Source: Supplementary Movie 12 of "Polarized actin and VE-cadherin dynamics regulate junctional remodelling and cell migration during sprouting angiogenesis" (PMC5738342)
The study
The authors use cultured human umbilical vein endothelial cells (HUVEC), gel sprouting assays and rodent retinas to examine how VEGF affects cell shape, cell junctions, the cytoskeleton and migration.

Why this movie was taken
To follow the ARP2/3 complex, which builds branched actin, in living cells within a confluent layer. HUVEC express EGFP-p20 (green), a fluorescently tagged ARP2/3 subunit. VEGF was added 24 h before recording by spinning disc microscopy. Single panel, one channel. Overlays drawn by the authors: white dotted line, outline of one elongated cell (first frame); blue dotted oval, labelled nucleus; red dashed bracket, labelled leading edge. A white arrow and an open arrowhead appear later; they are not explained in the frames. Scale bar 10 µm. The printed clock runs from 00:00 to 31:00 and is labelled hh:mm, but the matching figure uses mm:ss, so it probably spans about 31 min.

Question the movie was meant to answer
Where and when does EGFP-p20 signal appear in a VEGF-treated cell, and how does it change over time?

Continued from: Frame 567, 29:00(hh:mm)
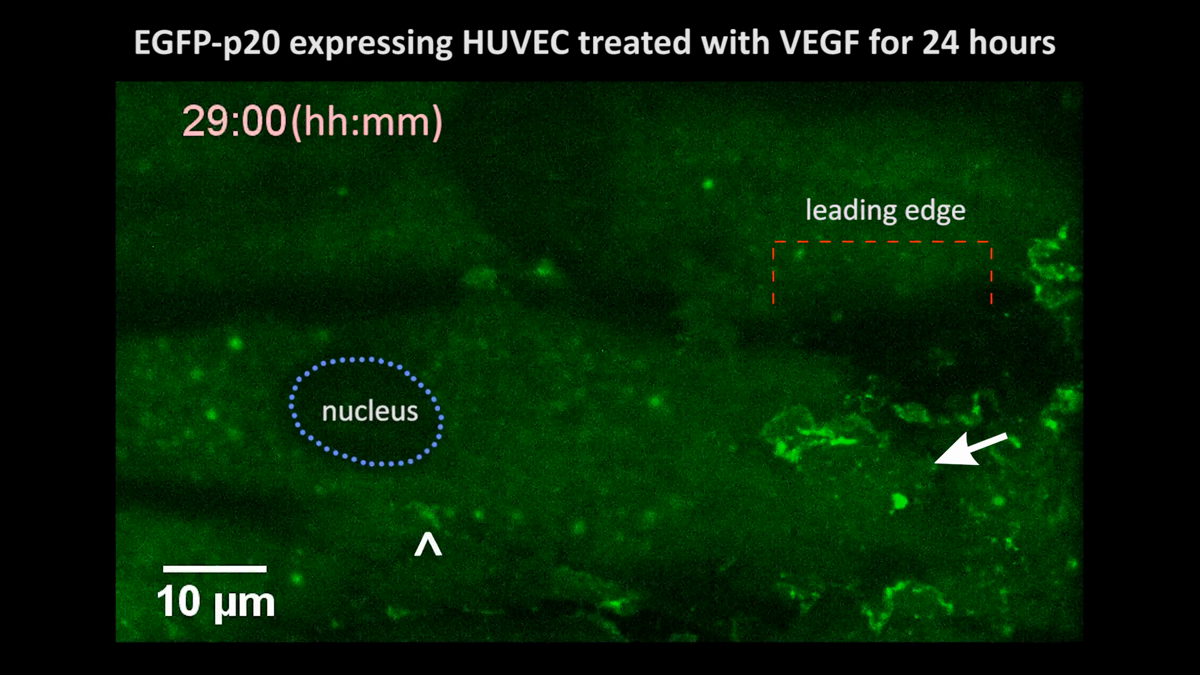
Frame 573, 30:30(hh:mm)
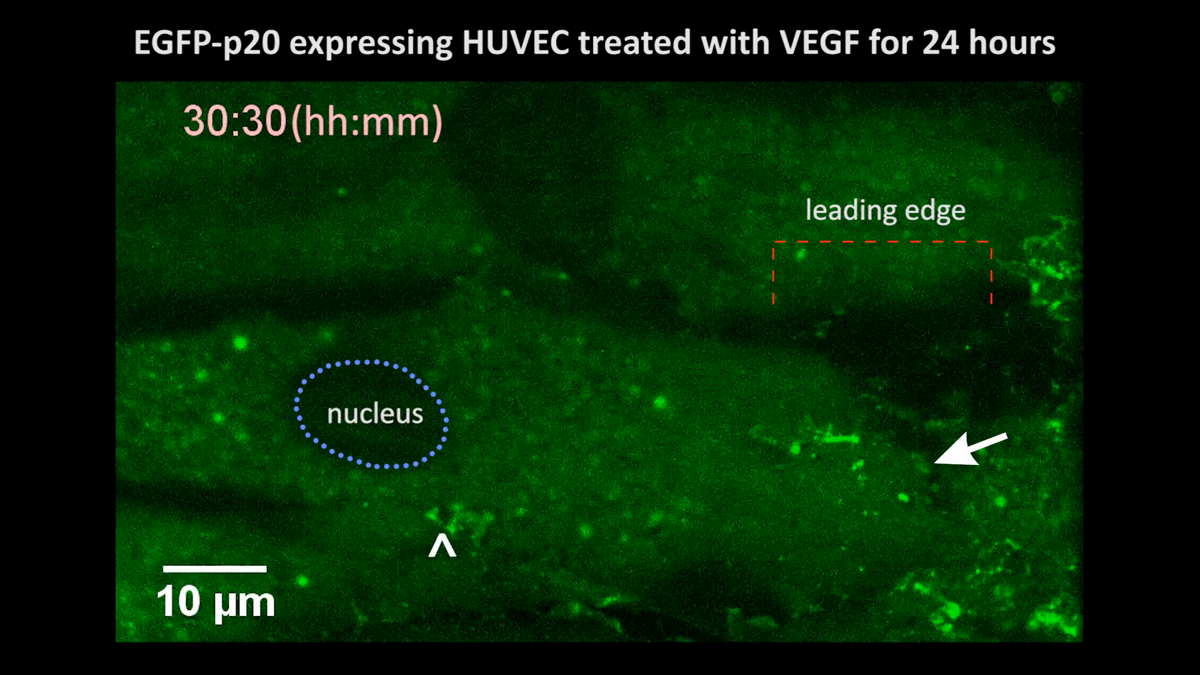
The leading junction has largely shut down its latest round of branching. The looped ARP2/3 patch lost its rim by 29:30, so the handover I described at 29:00 was brief. Its straight core persists as a line about 4 µm long, perhaps a stable stretch of junction that seeds bursts, though an ARP2/3-rich membrane fold could look similar. Ahead, toward the opposite long side, two rings about 4 µm wide opened by 29:30, then collapsed to faint traces. Diffuse signal rose by 30:30, making these losses convincing.

On the opposite long side itself, the patches seen at 29:00 have dispersed, and diffuse cytoplasmic signal now bulges across the dim strip to the lateral neighbour at the same place. This repeats the sequence seen after 21:30, a p20 burst followed by a bridge, and supports protrusion leaving overlap. The earlier bridge is meanwhile narrowing and breaking, so such overlaps are not permanent.

The flank arch near the leading end condensed into a dense wedge by 30:00, then gave way to a lacy network over 10 µm wide. Beside the nucleus, p20 gathered by 30:30 into a branched cluster about 6 µm wide, somewhat ahead of the earlier patch, so lateral activity recurs. The compact spot near the arrow shrank but survived. The nucleus oval advanced only about 0.5 µm.

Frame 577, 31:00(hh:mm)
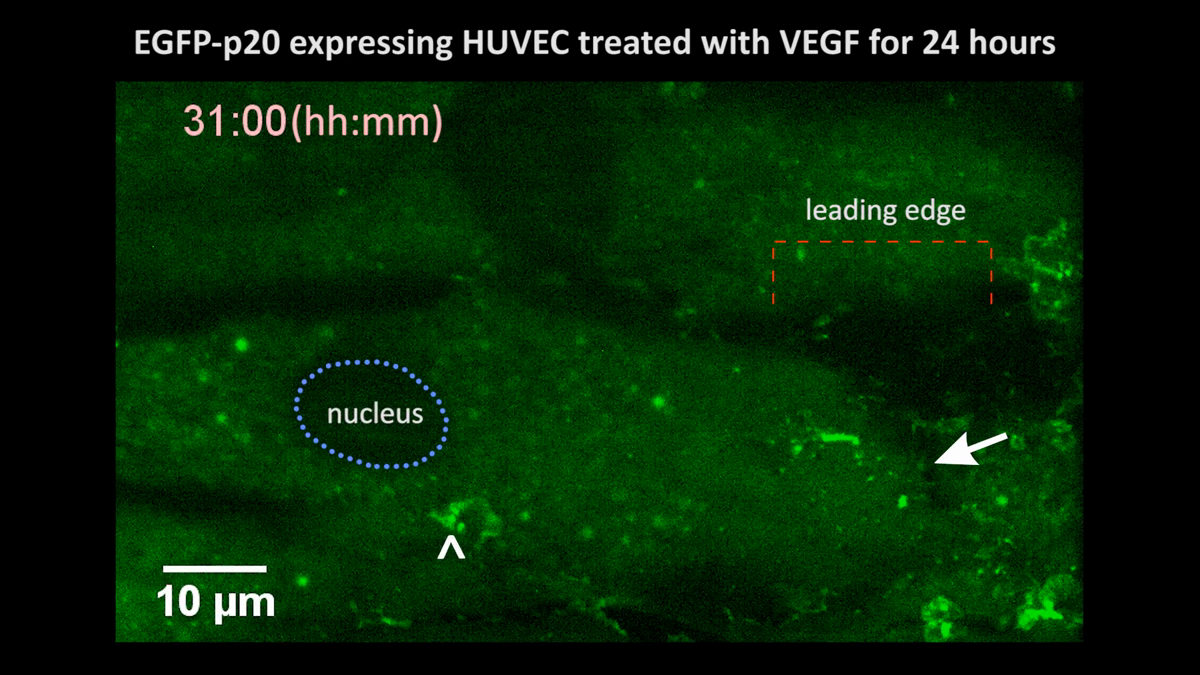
Branched-actin bursts are still opening into rims as the movie ends, including beside the nucleus. There, the branched ARP2/3 cluster spread within 30 s into an irregular open loop about 6-7 µm wide, brightest on its rearward side; the authors' arrowhead marks it. It grew although diffuse signal dimmed slightly, so recruitment is real. The loop fits a small junctional lamellipodium, but a ruffle or a neighbour's protrusion remains possible.

On the flank near the leading end, the lacy network resolved into a p20 ring about 3 µm wide and a separate dense, lobed patch, as if broad activation had split into discrete bursts. The straight core at the leading junction persists in place while traces around it fade, so it seeded no new burst in this step.

The nucleus oval did not move. Overall, ARP2/3 keeps re-firing at the leading end and intermittently along the sides, while the leading corner and nucleus have both advanced by about 10-12 µm. Forward migration is therefore well supported, but p20 alone does not show that these bursts drive it.

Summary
In this confluent, VEGF-treated layer, ARP2/3 works in local bursts. EGFP-p20 gathers from a diffuse pool at cell borders, often opens into a rim, and disperses, usually within one to two minutes if the clock is mm:ss. This suits junction-associated lamellipodia, described elsewhere as 1-5 µm structures working within about 5 min (PMC7815704), but ruffles and macropinocytic cups remain possible.

At 00:00, p20 was strongest at one leading corner and along the adjoining flank. Rings opened and collapsed around the leading end (07:00-08:00) and flank (12:30). From 13:00 to 19:00 the leading junction was never empty of p20. A large burst on the opposite side peaked near 21:00 and left a cytoplasmic bridge to the lateral neighbour that lasted past 29:00. At 31:00, flank sites and a loop beside the nucleus were active, while the leading junction was quieter.

The cell moved forward. The corner's p20 outline advanced about 12 µm between 00:30 and 28:00, roughly 0.4 µm/min with a pause from 11:30 to 16:00, and the nucleus moved 10-12 µm. The lateral neighbour on the opposite side did not move forward, so stage drift is not the cause.

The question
EGFP-p20 appears mainly at the leading end, where it recurs throughout. It also appears along the flank, less often on the opposite side (02:30-04:30, 07:30-09:00, 19:30-21:30, 27:30-29:00) and intermittently beside the nucleus. It forms patches, rims or lines that disperse, and sites often re-fire; some accumulations last several minutes. Front bias is clear but not exclusive, as in other work where large lamellipodia form at the migration front and small ones at lateral borders (PMC7815704).

Without a membrane or VE-cadherin marker, I cannot always assign a burst to this cell. With one cell and no untreated control, the movie cannot show that VEGF caused the pattern or that these bursts drive migration. Focus changes weaken brightness comparisons.

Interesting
First, the corner advances although single bursts collapse, but features in the neighbour ahead move the same way at about 0.4 µm/min, so the corner gains only some 2-3 µm on it. Migration here looks largely collective. In zebrafish vessels, oscillating junctional lamellipodia are proposed to ratchet cells over each other (PMC6119192); that could supply the small gain. I am sure of the advance, less of its cause. Mosaic membrane labels, VE-cadherin imaging and a brief ARP2/3 block would test it.

Second, two opposite-side bursts (19:30-21:30 and 27:30-29:00) were followed by diffuse cytoplasm bridging the dim strip to the neighbour, so protrusion may outlast its ARP2/3. Following VE-cadherin in these bridges would show whether overlap makes new adhesions.

Third, sites re-fire. Arches beside the nucleus came at about 12:00, 18:00, 23:30 and 28:00, every five to six minutes, which would fit excitable Rac-WAVE signalling with delayed inhibition; four events are too few to be sure. In the study's Rac1-sensor movie, the VEGF-treated cell shows its highest Rac activity at one end, which is consistent but not local proof. A Rac sensor imaged together with p20 would test it.

Fourth, a straight p20 line present from about 24:00 to 31:00 stays within about 1 µm while the nucleus moves some 3 µm past it. It could be an anchored junction or a membrane fold; co-imaging VE-cadherin and F-actin would distinguish them.

